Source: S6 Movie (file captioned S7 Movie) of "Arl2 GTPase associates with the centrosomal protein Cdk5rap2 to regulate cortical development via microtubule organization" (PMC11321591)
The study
The authors lower or overexpress Arl2 in mouse neural progenitor cells, in culture and in the embryonic cortex, and examine proliferation, migration, microtubules and mitochondria.

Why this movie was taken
Arl2 has been linked to both mitochondria and microtubules, so both were filmed live in cultured mouse neural progenitors. Four rows: vector control, Arl2-WT (wild type), Arl2-Q70L (dominant-active form), Arl2-T30N (dominant-negative form). Three columns: merge (mitochondria red, Mito-RFP; alpha-tubulin green, a ViaFluor-488 live microtubule dye according to the matching figure legend); alpha-tubulin alone in a blue-green-yellow colour scale; mitochondria alone, dark on white. Not every cell in view shows the mitochondrial marker. 21 frames; printed clock 00:00 to 01:40 (hh:mm), about 5 min apart. Scale bar 10 µm.

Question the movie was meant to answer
What do the mitochondria and microtubules look like over time in cells expressing each form of Arl2, compared with control?

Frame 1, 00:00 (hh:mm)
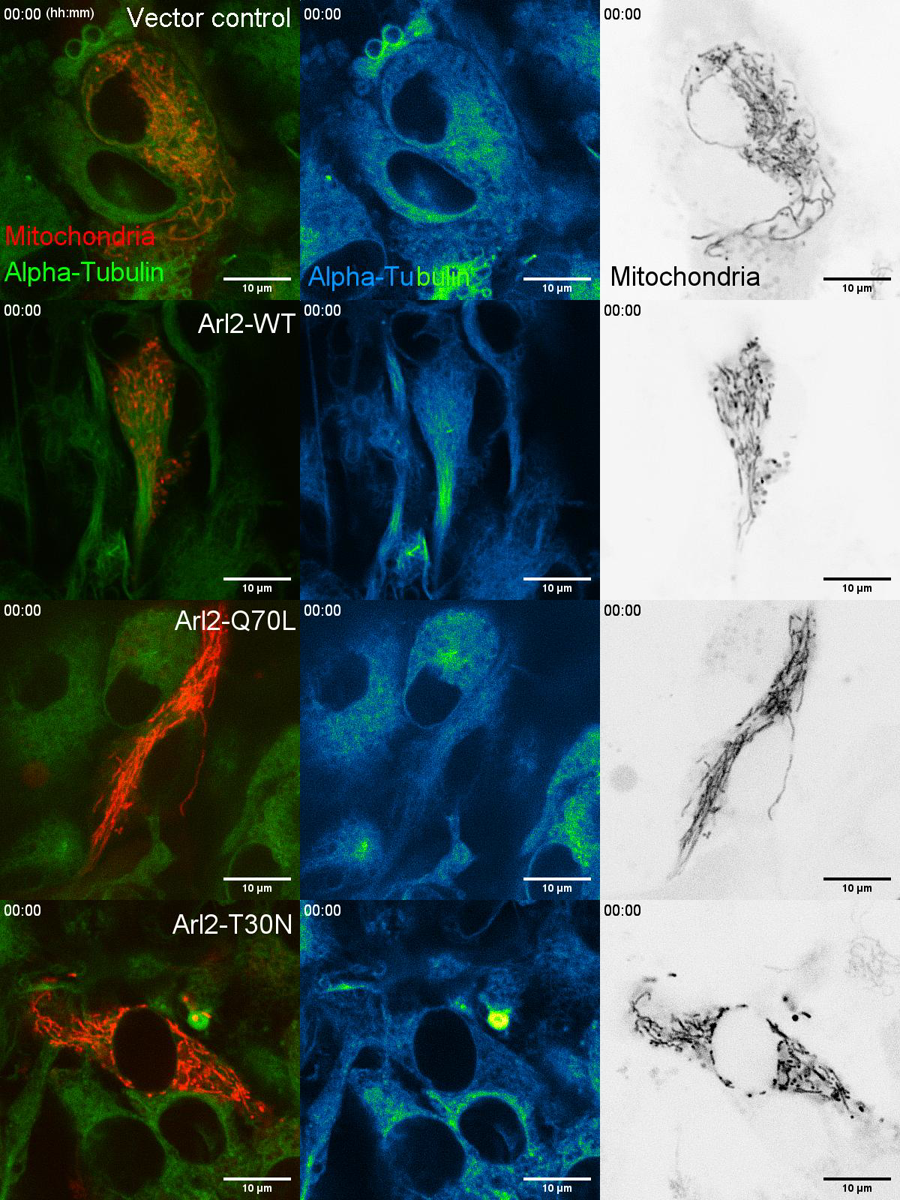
Neural progenitors keep their mitochondria as tubules that fuse, divide and travel on microtubules, in general by kinesin and dynein, so the microtubule layout largely sets where mitochondria lie. Arl2 could act on both: with tubulin cofactors it helps make alpha/beta-tubulin dimers [PMC4574351], and a pool inside mitochondria supports fusion and function [PMC5381910]. In HeLa cells T30N fragments mitochondria and thins microtubules, while Q70L leaves mitochondria intact but thins microtubules most, and added wild type changes neither [PMC4050054].

At the start, the control cell holds a dense network beside and around its nucleus, with a thin tubule along the nuclear rim and longer strands sweeping into its periphery. The Arl2-WT cell's mitochondria line up with a microtubule bundle entering its tapered process; round ones sit near one pole of an adjoining nucleus. A short, bright tubulin rod lies in the bundle beside that nucleus, possibly at the centrosome. The Q70L cell carries long, parallel mitochondria in a band, with one lone tubule along the far flank of a dark, nucleus-like oval; its tubulin is weaker than that of bright neighbours. The T30N cell has mitochondria on both sides of its nucleus, many looking like rods and beads, although piece lengths overlap with the control's.

With one marked cell per condition, differing in shape, these differences are only a starting point.

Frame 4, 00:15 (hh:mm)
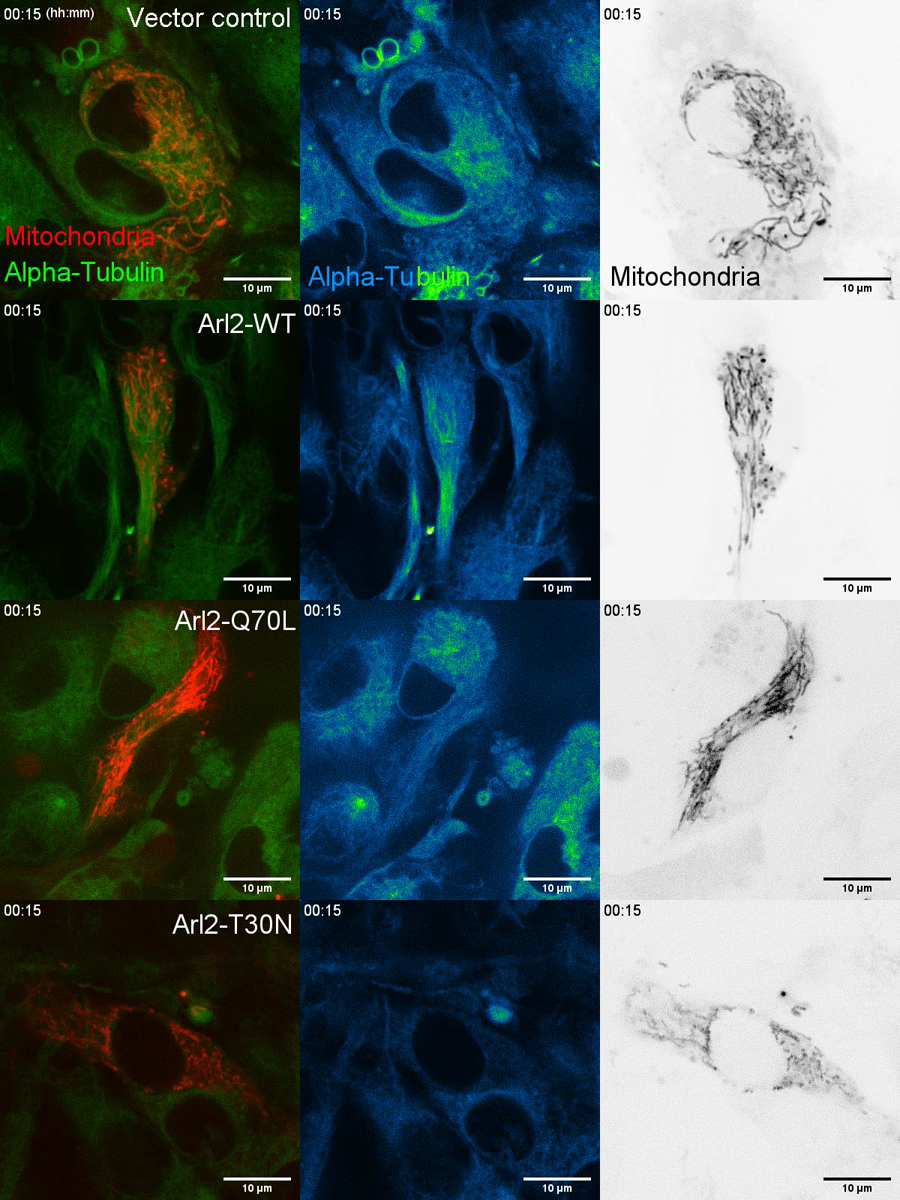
All four cells broadly keep their mitochondrial layout while rearranging individual tubules within minutes, as expected if motors, fusion and fission keep remodelling a network held on a more stable microtubule scaffold. The control's perinuclear mass persists, but its long peripheral strands have become looped and bent and have started to draw back, probably through motor pulling or slackening as the cell edge shifts. In the Arl2-WT cell, mitochondria still follow the bundle into the process, the round ones remain near the nucleus, and the short tubulin rod stays inside the bundle.

The Q70L cell changes most: the lone mitochondrion on the nucleus's far flank is mostly gone by 00:05, leaving a short piece that then disappears too. It may have been retracted, divided or moved out of focus. Mitochondria also thin out from the narrow end of the band, while a thin strand leaves the other end by 00:10-00:15 and curves around a neighbouring cell.

The T30N cell's mitochondria and tubulin fade together from 00:10, to about a third of their starting mitochondrial brightness at 00:15, and so does tubulin in its neighbours. Mitochondrial detail stays as crisp relative to its brightness, so less collected light is likelier than defocus, microtubule loss or mitochondrial damage.

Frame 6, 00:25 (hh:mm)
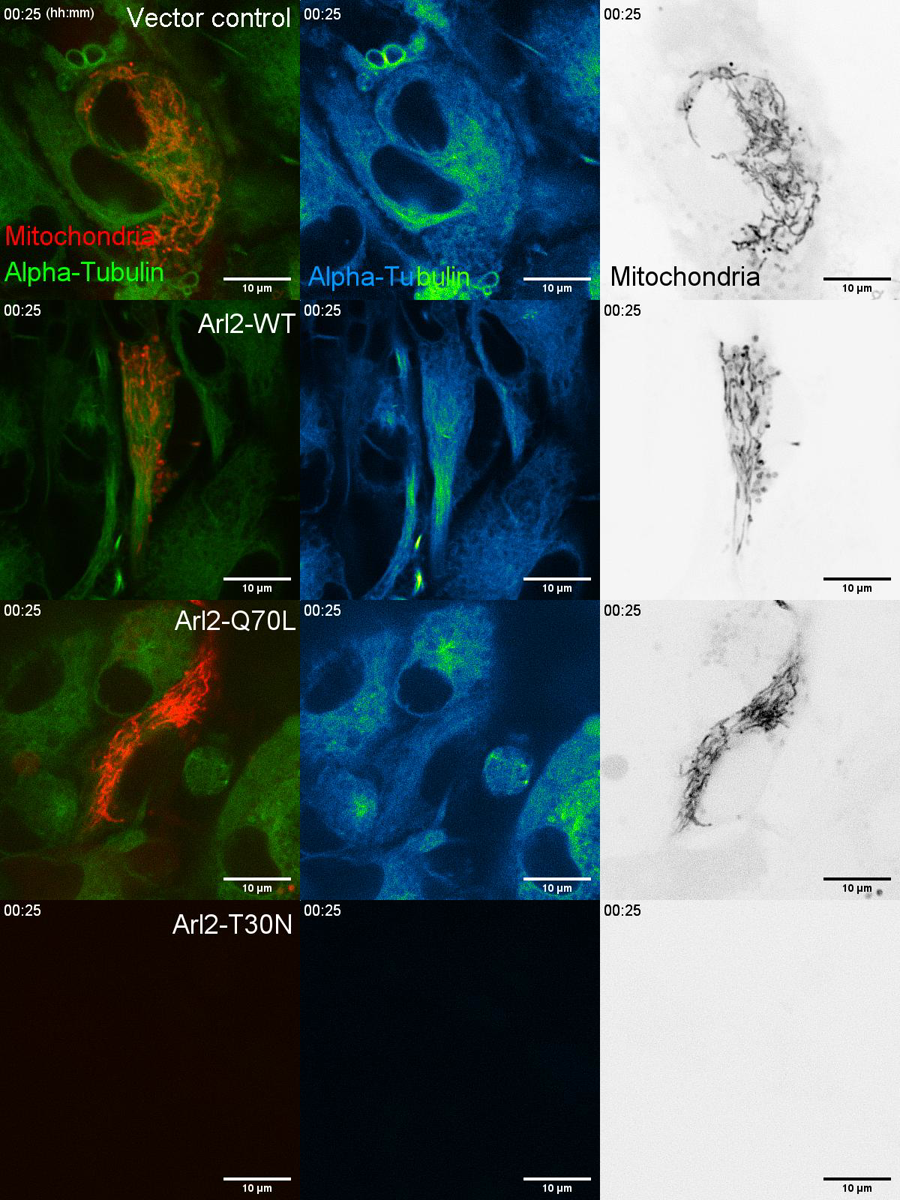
Mitochondria in the three visible cells keep bending and regrouping, and in two of them the outer ones withdraw. In the control, the large peripheral loops give way to a compact tangle: the strands that swept beneath the lower nucleus pull back by about 6 µm from their starting reach, leaving short, dense pieces at the far end. Retraction along microtubules, fission or strands leaving the focal plane could each explain this. In the Arl2-WT cell, mitochondria still track the bundle into the process, round ones persist near the nucleus, and a short mitochondrion now lies at that nucleus's opposite rim. This suggests the nucleus belongs to this cell.

The Q70L band shortens from about 40 to 30 µm in view as mitochondria leave both ends. What remains becomes wavier, crowds at the bend of the body and hooks around the lower pole of the nucleus-like oval. Motor pulling or slackening of the cell could do this, but its microtubules are too faint to show which.

The T30N signal rises slightly at 00:20 with mitochondrial detail as sharp as before. At 00:25 marked cell, neighbours and both signals vanish together, so this is an acquisition failure, not a cellular response, and T30N cannot be assessed here.

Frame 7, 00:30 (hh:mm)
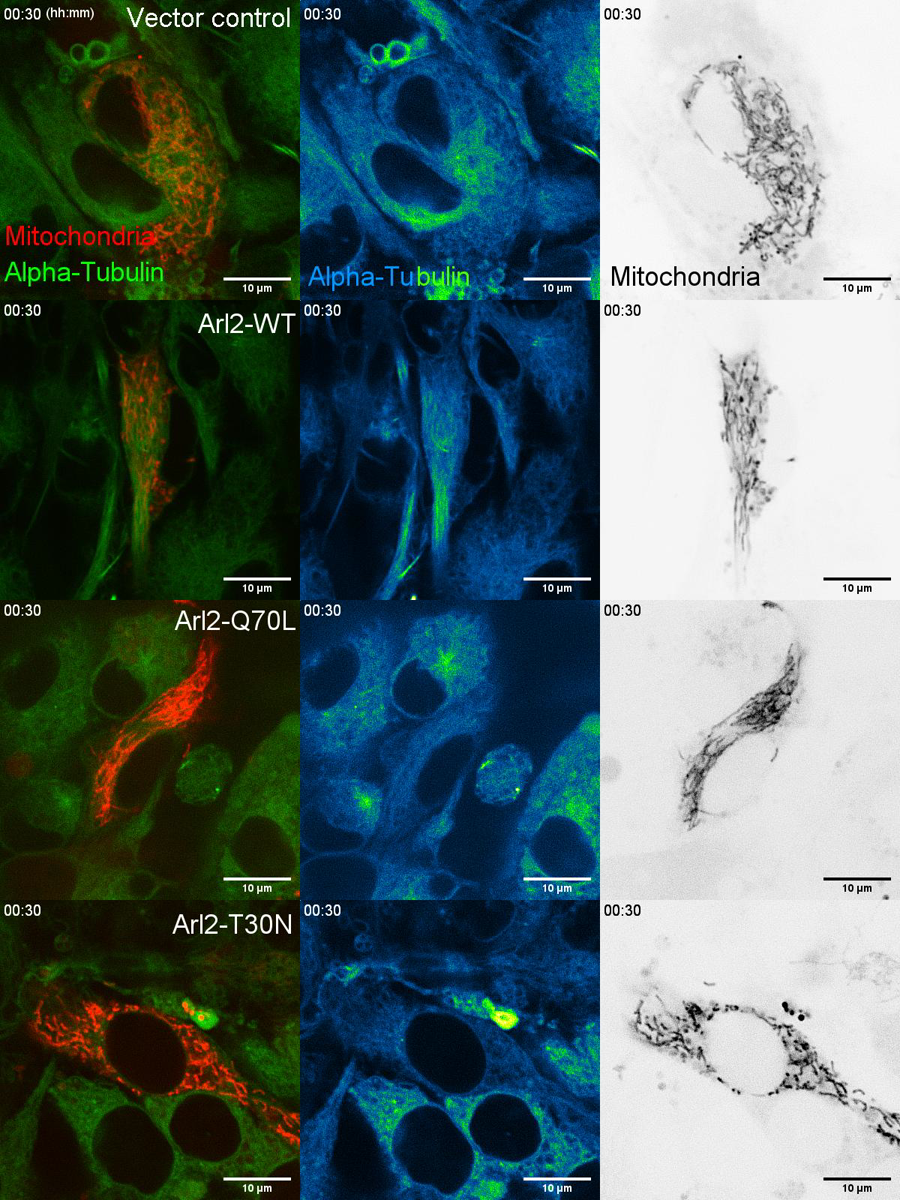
The T30N cell is intact, with mitochondria on both sides of its nucleus, so the blank frame was an acquisition failure. Its mitochondria again include many short rods, with dots lining the nuclear rim, but also curved tubules. The beaded look would fit less fusion or more fission, yet the lengths of visible pieces overlap with the control's, and nothing shows fragmentation progressing. Tubulin stays mostly diffuse, without clear bundles.

The control's mitochondria open from a compact tangle into a looser mesh of curved tubules around the tubulin-rich area beside the nuclei, although the strands that once swept beneath the lower nucleus do not return. In the Arl2-WT cell, tubules still run with the bundle, round mitochondria remain near the nuclear pole, and the short mitochondrion is still at the nucleus's opposite rim.

In the Q70L cell, a short mitochondrion appears across the dark oval from the main band, where the lone strand ran at the start. That strand may therefore have left focus rather than been lost, and the band may be only the mitochondria-rich side of a wider cell.

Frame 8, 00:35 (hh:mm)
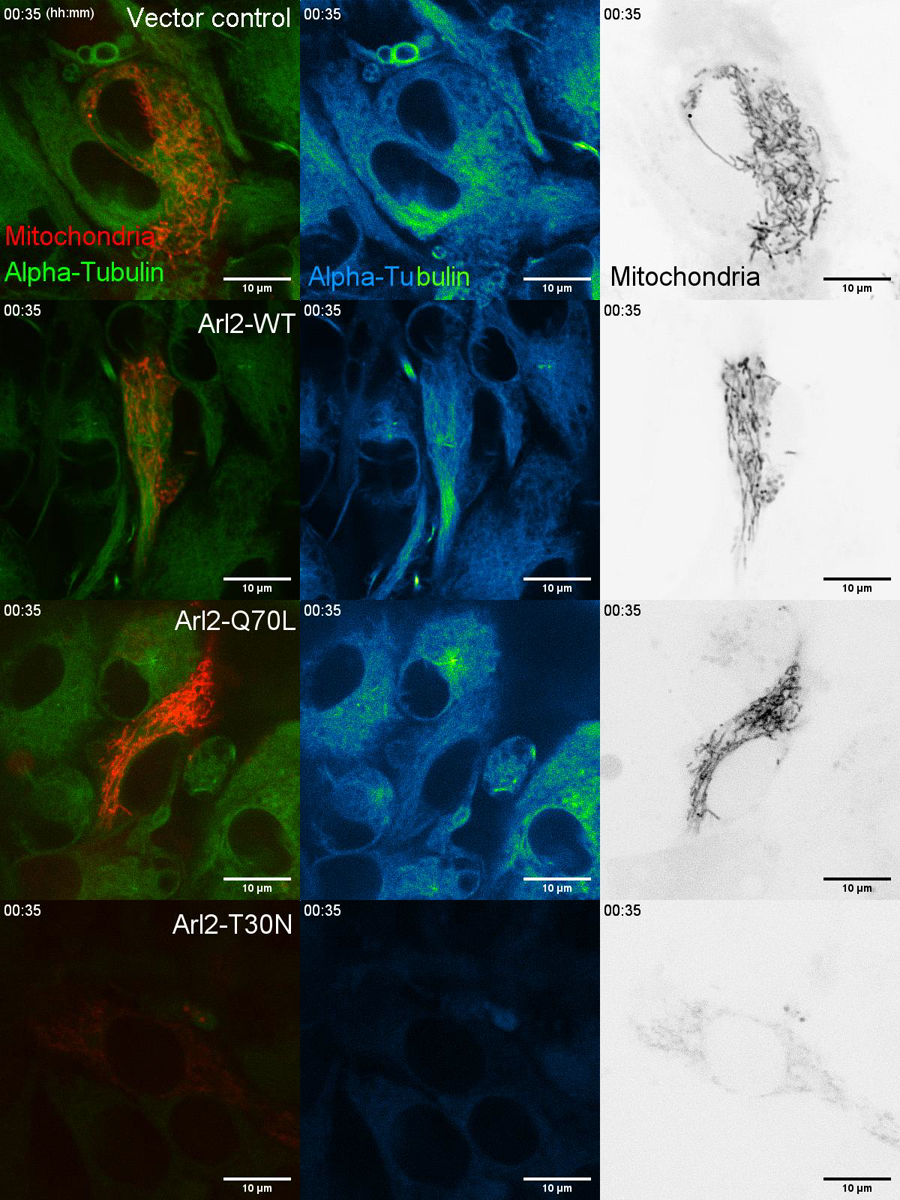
Mitochondria in the three assessable cells keep changing shape locally. In the control, a long, thin tubule again traces the rim of the upper nucleus, where a similar one lay at the start and only a shorter stretch showed five minutes earlier. It may be one strand drifting in and out of focus, although fusion of pieces along the rim cannot be excluded. The Arl2-WT cell keeps its cluster of round mitochondria near the nuclear pole and a short mitochondrion over the nucleus; its tubules still run with the bundle, and the tubulin rod beside the nucleus is now distinct.

In the Q70L cell, mitochondria at the broad end loop into a looser mesh, while the short one across the nucleus shrinks to a faint dot. Weak tubulin signal borders both sides of that nucleus, supporting the wider-cell reading, and faint streaks run roughly parallel to the main mitochondrial band.

T30N mitochondria and tubulin dim to about an eighth of their usual mitochondrial brightness along with the neighbours' tubulin. Nucleus and mitochondria stay faintly outlined in place, so this is another loss of collected light, and it prevents assessment.

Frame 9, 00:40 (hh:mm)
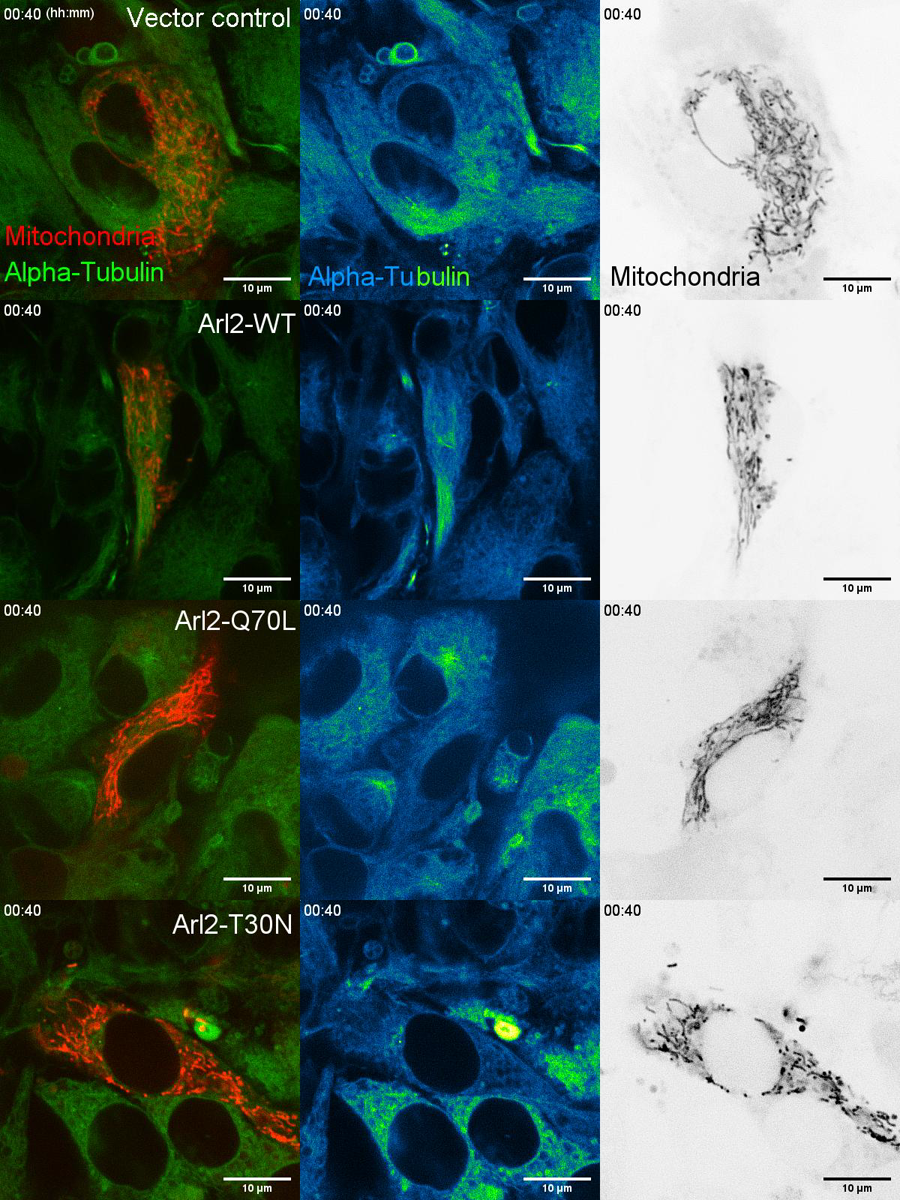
The T30N cell returns at full brightness with its layout intact, so the dimming at 00:35 was not mitochondrial loss. Short rods and beads remain conspicuous on both sides of its nucleus, with a few longer tubules, and show no clear further fragmentation. Its tubulin is weaker than in the two-nucleus neighbour area below it. Fewer microtubules would fit other work in which T30N thins the array [PMC4050054], but a thinner cell, uneven dye uptake or focal plane could do the same.

In the control, the tubule along the upper nuclear rim persists, supporting a lasting strand, while the main mesh loosens into shorter-looking, curved pieces. Arl2-WT mitochondria stay aligned with the microtubule bundle; the round cluster near the nuclear pole is again less distinct, so it fluctuates.

The Q70L mitochondria straighten into more parallel strands beside the nucleus, so their earlier looping was at least partly reversible. Changing motor forces or cell tension probably explains this. The band is still shorter than at the start, so its ends have not refilled.

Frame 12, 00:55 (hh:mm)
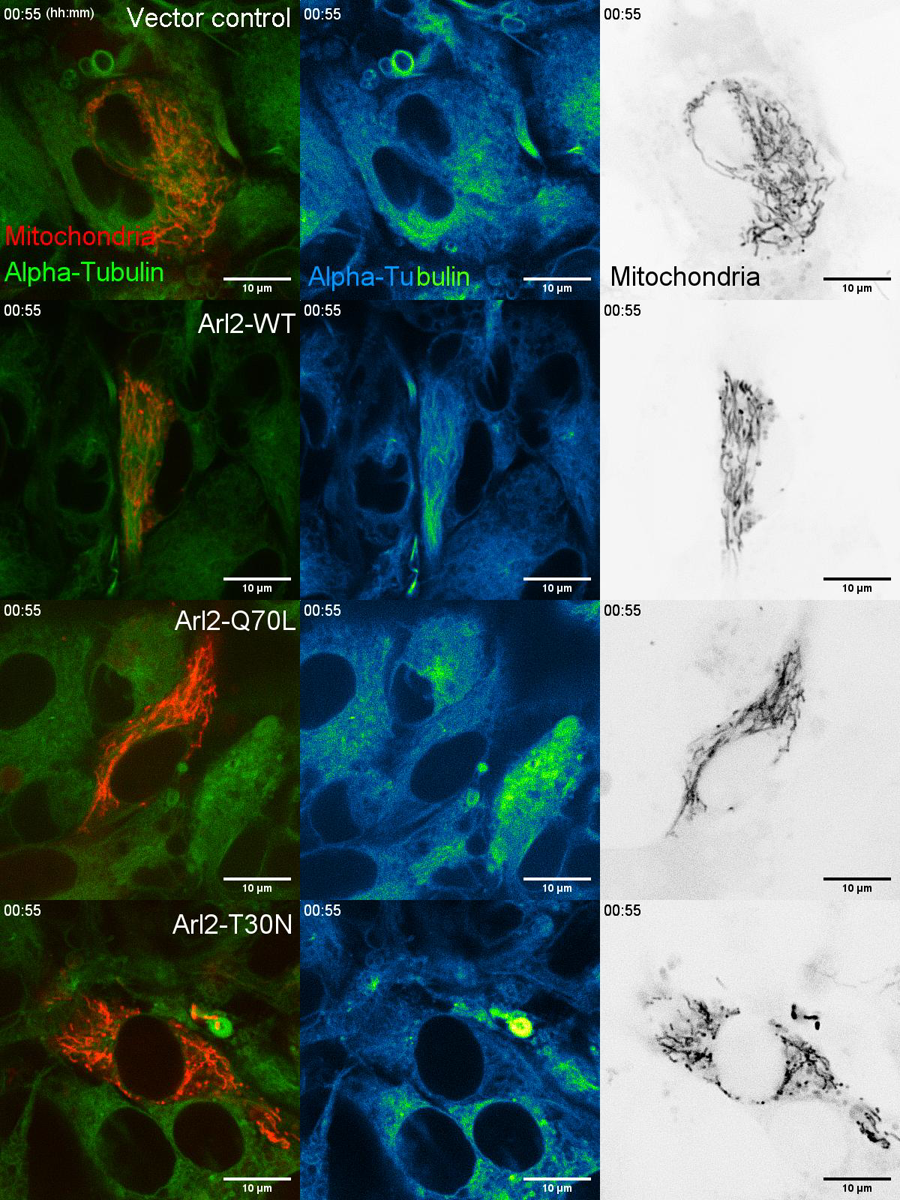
The Arl2-WT cell moves its nucleus along its long axis: between 00:40 and 00:55 the adjoining nucleus shifts about 5 µm toward the process, passing the short tubulin rod in the bundle, which moves less. The mitochondrion at its far rim travels with it, further evidence that the nucleus is this cell's. Nuclei of progenitors are known to migrate within the cell, pulled or pushed by motors and actomyosin, but a shifting optical section may add to what is seen here. Its microtubules resolve into several long, slightly wavy strands with mitochondria parallel to them. Mitochondria reach farther into the process at 00:50 than at 00:55, so this extension is not sustained.

In the Q70L cell, mitochondria draw into a narrower strand where they pass the nucleus and spread at the broad end, and by 00:50 a branch descends along the nucleus's opposite flank. This supports the wider-cell reading. Fine tubulin streaks run along the same axis, so microtubules probably guide this layout, though the branch could have come into focus.

The control regains long, curved tubules and keeps its nuclear-rim strand. Its lower nucleus looks indented, by deformation or a changed optical section.

The T30N mitochondria leave a gap between the nucleus and the group in the process. Curved tubules accompany the short rods and rim beads, arguing against progressive fragmentation.

